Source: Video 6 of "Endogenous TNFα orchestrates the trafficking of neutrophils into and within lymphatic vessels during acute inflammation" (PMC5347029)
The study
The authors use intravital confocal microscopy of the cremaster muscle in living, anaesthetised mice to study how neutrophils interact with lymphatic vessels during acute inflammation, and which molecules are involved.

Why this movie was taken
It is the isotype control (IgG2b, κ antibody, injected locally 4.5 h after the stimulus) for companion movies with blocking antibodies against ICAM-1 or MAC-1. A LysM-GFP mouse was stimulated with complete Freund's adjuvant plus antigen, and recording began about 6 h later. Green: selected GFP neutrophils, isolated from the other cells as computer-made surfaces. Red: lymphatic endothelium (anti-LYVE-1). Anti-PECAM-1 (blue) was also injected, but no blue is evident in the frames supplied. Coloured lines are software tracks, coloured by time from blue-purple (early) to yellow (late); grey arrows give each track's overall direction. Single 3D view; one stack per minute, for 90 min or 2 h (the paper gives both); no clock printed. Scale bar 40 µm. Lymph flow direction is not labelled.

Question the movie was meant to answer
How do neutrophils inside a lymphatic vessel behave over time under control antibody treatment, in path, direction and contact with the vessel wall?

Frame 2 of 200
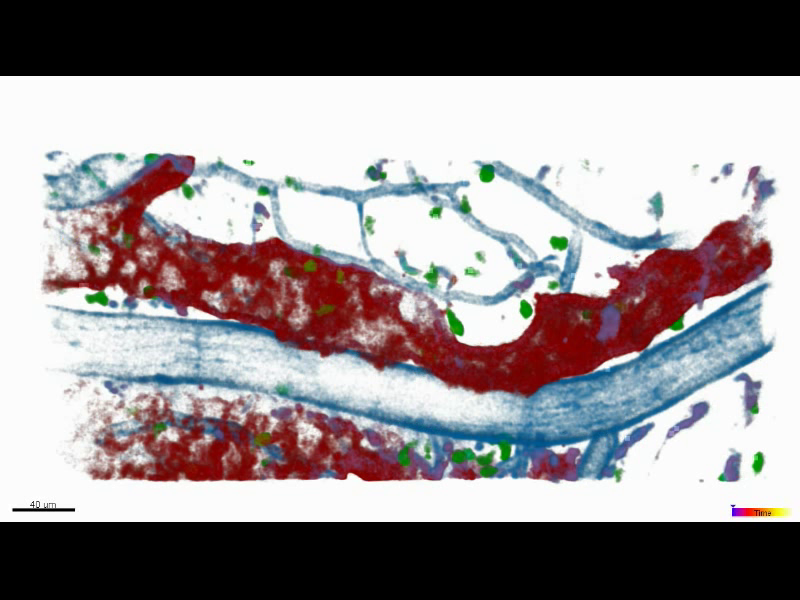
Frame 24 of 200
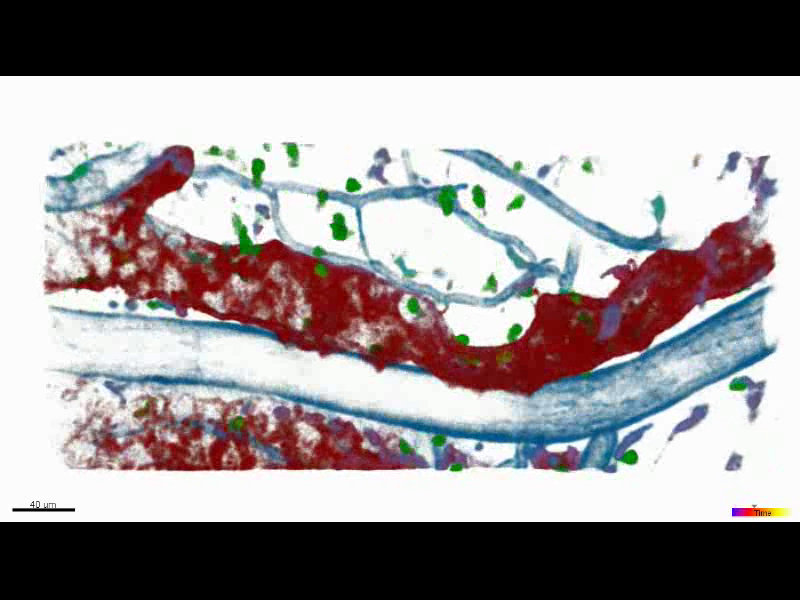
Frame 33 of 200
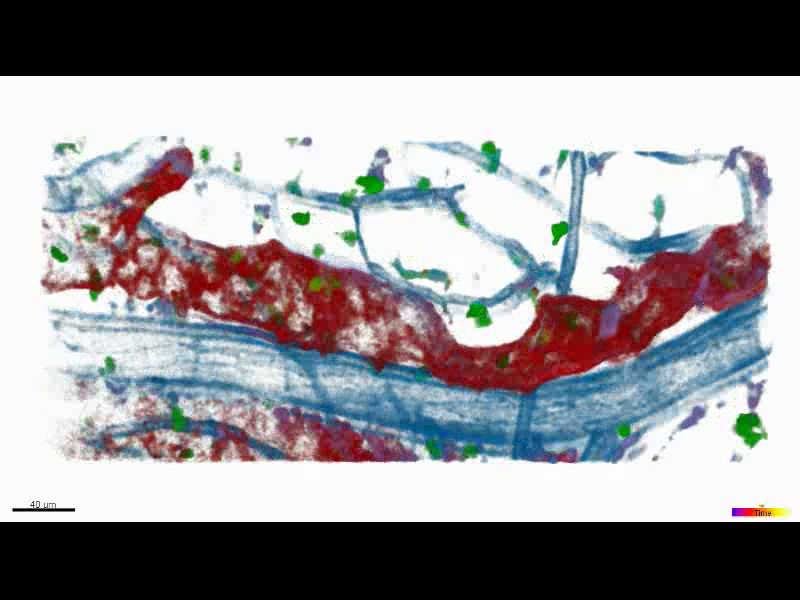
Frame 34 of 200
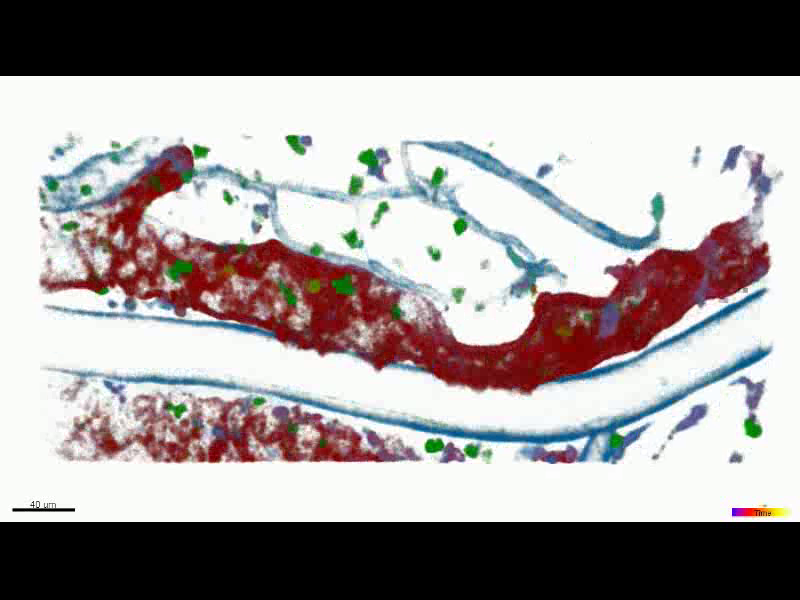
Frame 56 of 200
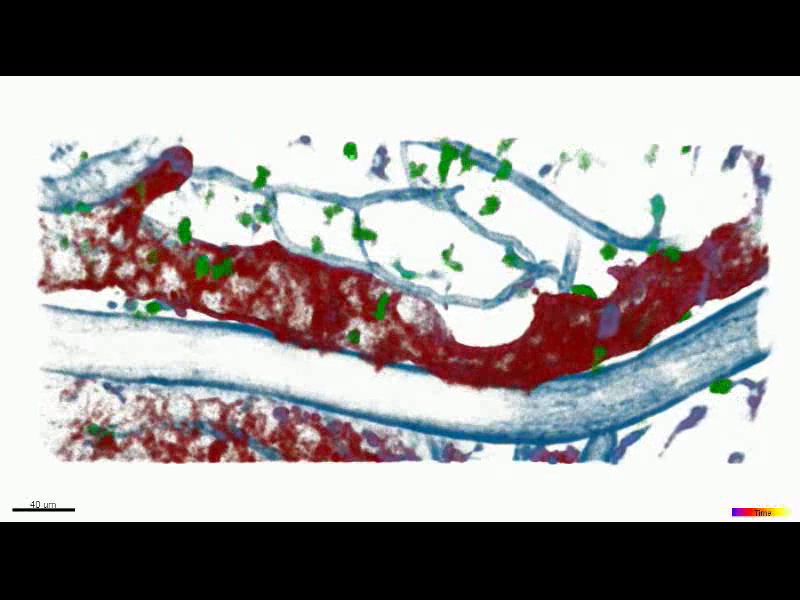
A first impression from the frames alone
A near-stationary GFP cell sits just outside the lymphatic wall, with a LYVE-1-overlaid partner just inside and occasional continuous GFP across the margin. Seen: a compact GFP body recurs at nearly the same spot between the lymphatic and the adjacent capillary in most sampled images from frame 11 to frame 63, while other tissue neutrophils change place. A second, LYVE-1-overlaid body lies just inside the outline opposite it from frame 2 to about frame 36, barely moving at first. In frames 16, 31 and 46 the two appear to touch or form one elongated body across the margin. The notes mention the held inner cell but not the outer one or the bridging. Inference: this could be a resident LysM-positive macrophage or dendritic-like cell contacting a luminal neutrophil, a slow or arrested transmural crossing, or a fixed entry point used by several cells in turn. Alternatives are two unrelated cells overlapping in projection, or successive cells stopping at the same spot.

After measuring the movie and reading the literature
A parked green cell beside a lymphatic wall
One green immune cell stays almost fixed between a small blood vessel and a lymphatic vessel for the whole recording while other cells come up to it and move on; the apparent "bridges" across the lymphatic wall fill only 8 of 62 frames, involve different cells, and cannot be told from cells overlapping in depth.

The tests that would settle this, sections in depth and a second cell marker, cannot be run on a single rendered view. What follows is one site in one movie.

In this living mouse muscle, a thin blood capillary runs against the upper wall of an inflamed lymphatic. The first reader noticed a green cell held at that cleft, a second one just inside the lymphatic outline, and green signal sometimes joining the two.

The held cell is real. It is about 8 µm wide, is found in 60 of 62 raw frames, and is the only green site in this movie occupied that persistently. It is not perfectly fixed: after frame 43 it edges about 4.5 µm away from the wall. The inner body is real too. It rests opposite the outer one until about frame 20 and then moves deeper into the outline.

The joining is weaker. Green is continuous across the margin here in 8 of 62 frames, and these are three different encounters. In frames 16-20 the two bodies abut, then part. At frame 31 a third cell arrives along the capillary and slides over the inner one, with little red over it, as for tissue cells. In frames 42-50 two bodies merge under the edge and green then emerges past the held cell and runs along the capillary. When cells sit on both sides, joining is rarer here (6/42 and 8/38 frames) than elsewhere on the edge (17/31), which speaks against a special crossing point.

The best reading is a resident or long-arrested myeloid cell in the cleft with traffic passing it, flattened into apparent bridges. Its type is inferred, because LysM-GFP also labels other myeloid cells. All four measurable companion movies have persistent green sites near the lymphatic, but crowding inflates these and none was verified as one cell.

The most interesting alternative is one cell leaving the lymphatic in the last encounter. Red over a cell is a rough depth cue: tracked luminal cells read about 0.94 and tissue cells about 0.15, but the groups meet near 0.5. The emerging body reads 0.33-0.55, so a cell passing over the vessel fits as well, and the merger blurs its identity.

The paper's figure of this vessel shows only four selected crawlers and none of these cells. Its text and supplement report entry and crawling, not fixed wall cells or exit. Fixed perivascular cells beside neutrophil hotspots are known on venules (PMC9672103), and arrest and T-cell exit in skin lymphatics (PMC6440485). What remains is an unidentified parked cell and an unproven variant of known behaviour.

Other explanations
1. One slow or arrested cell crossing the wall (inner and outer bodies the same cell): about 3%. Against: two bodies before and after contact, and the outer one remains to the end.
2. Real exit of one GFP cell from lymphatic to tissue at frames 43-50 (1 event): about 10%. For: a body inside the red outline moves out over about 5 frames and none is left inside. Against: R/G 0.33-0.55, in the zone where luminal and tissue cells overlap; two cells merge just before and one is probably a newcomer; no orthogonal view.
3. Preferred crossing portal or sentinel-guided docking site: about 7%. Against: bridging not enriched; the frame-31 visitor seems superficial; one site only.
4. Fixed autofluorescent debris or rendering artefact: about 5%. Against: outline changes, it shifts relative to the wall, and it appears in both rendering styles (frames 63 and 64-79). Autofluorescence not tested.
5. Several cells stopping in turn at one place rather than one outer cell: about 10%. Against: continuous presence in 60/62 frames without a gap after frame 5; swaps during the overlaps (frames 30-31, 43-52) cannot be excluded.

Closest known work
Nearest, opened: PMC9672103: in LysM-EGFP cremaster, fixed perivascular mast cells create neutrophil exit hotspots on venules (about 70% of hotspots within 10 µm of a mast cell); macrophages and dendritic cells lie along all blood vessel types. Same: fixed perivascular cell with neutrophils passing. Differs: blood vessel wall, labelled cell type, quantified.
PMC6440485 (opened): in skin lymphatic capillaries about 10% of DCs stay arrested for an hour; 5-10% of T cells exit to tissue in 2-5 min. Same: arrest and exit at lymphatics. Differs: cell types, and arrest is inside the vessel.
PMC5347029 (source, opened): rapid neutrophil entry and luminal crawling; no fixed partner.
Search entries only, not opened: PMC6456621, PMC8437435 (transmigration hotspots, blood endothelium), PMC8008951 (DC docking via LYVE-1).
Left as new: only that one unidentified LysM-GFP+ body sat at a capillary-lymphatic cleft in one movie while others passed.

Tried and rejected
Timing from the colour-bar pointer: unreadable; edge drift used instead. The tracked phase shows nearly every step twice, so its frame count is not a clock. Depth by R/G: the luminal and tissue groups overlap near 0.5 and one luminal match (frames 25-26) read 0.51-0.54, so it cannot settle frames 43-50. First edge extraction failed, redone. Rejected: one continuous elongated cell (bodies separate intact); frame 31 as the same pair bridging (a third cell); an unusual bridging rate (not enriched). My first statement that the outer cell is absolutely stationary was too strong and is corrected.

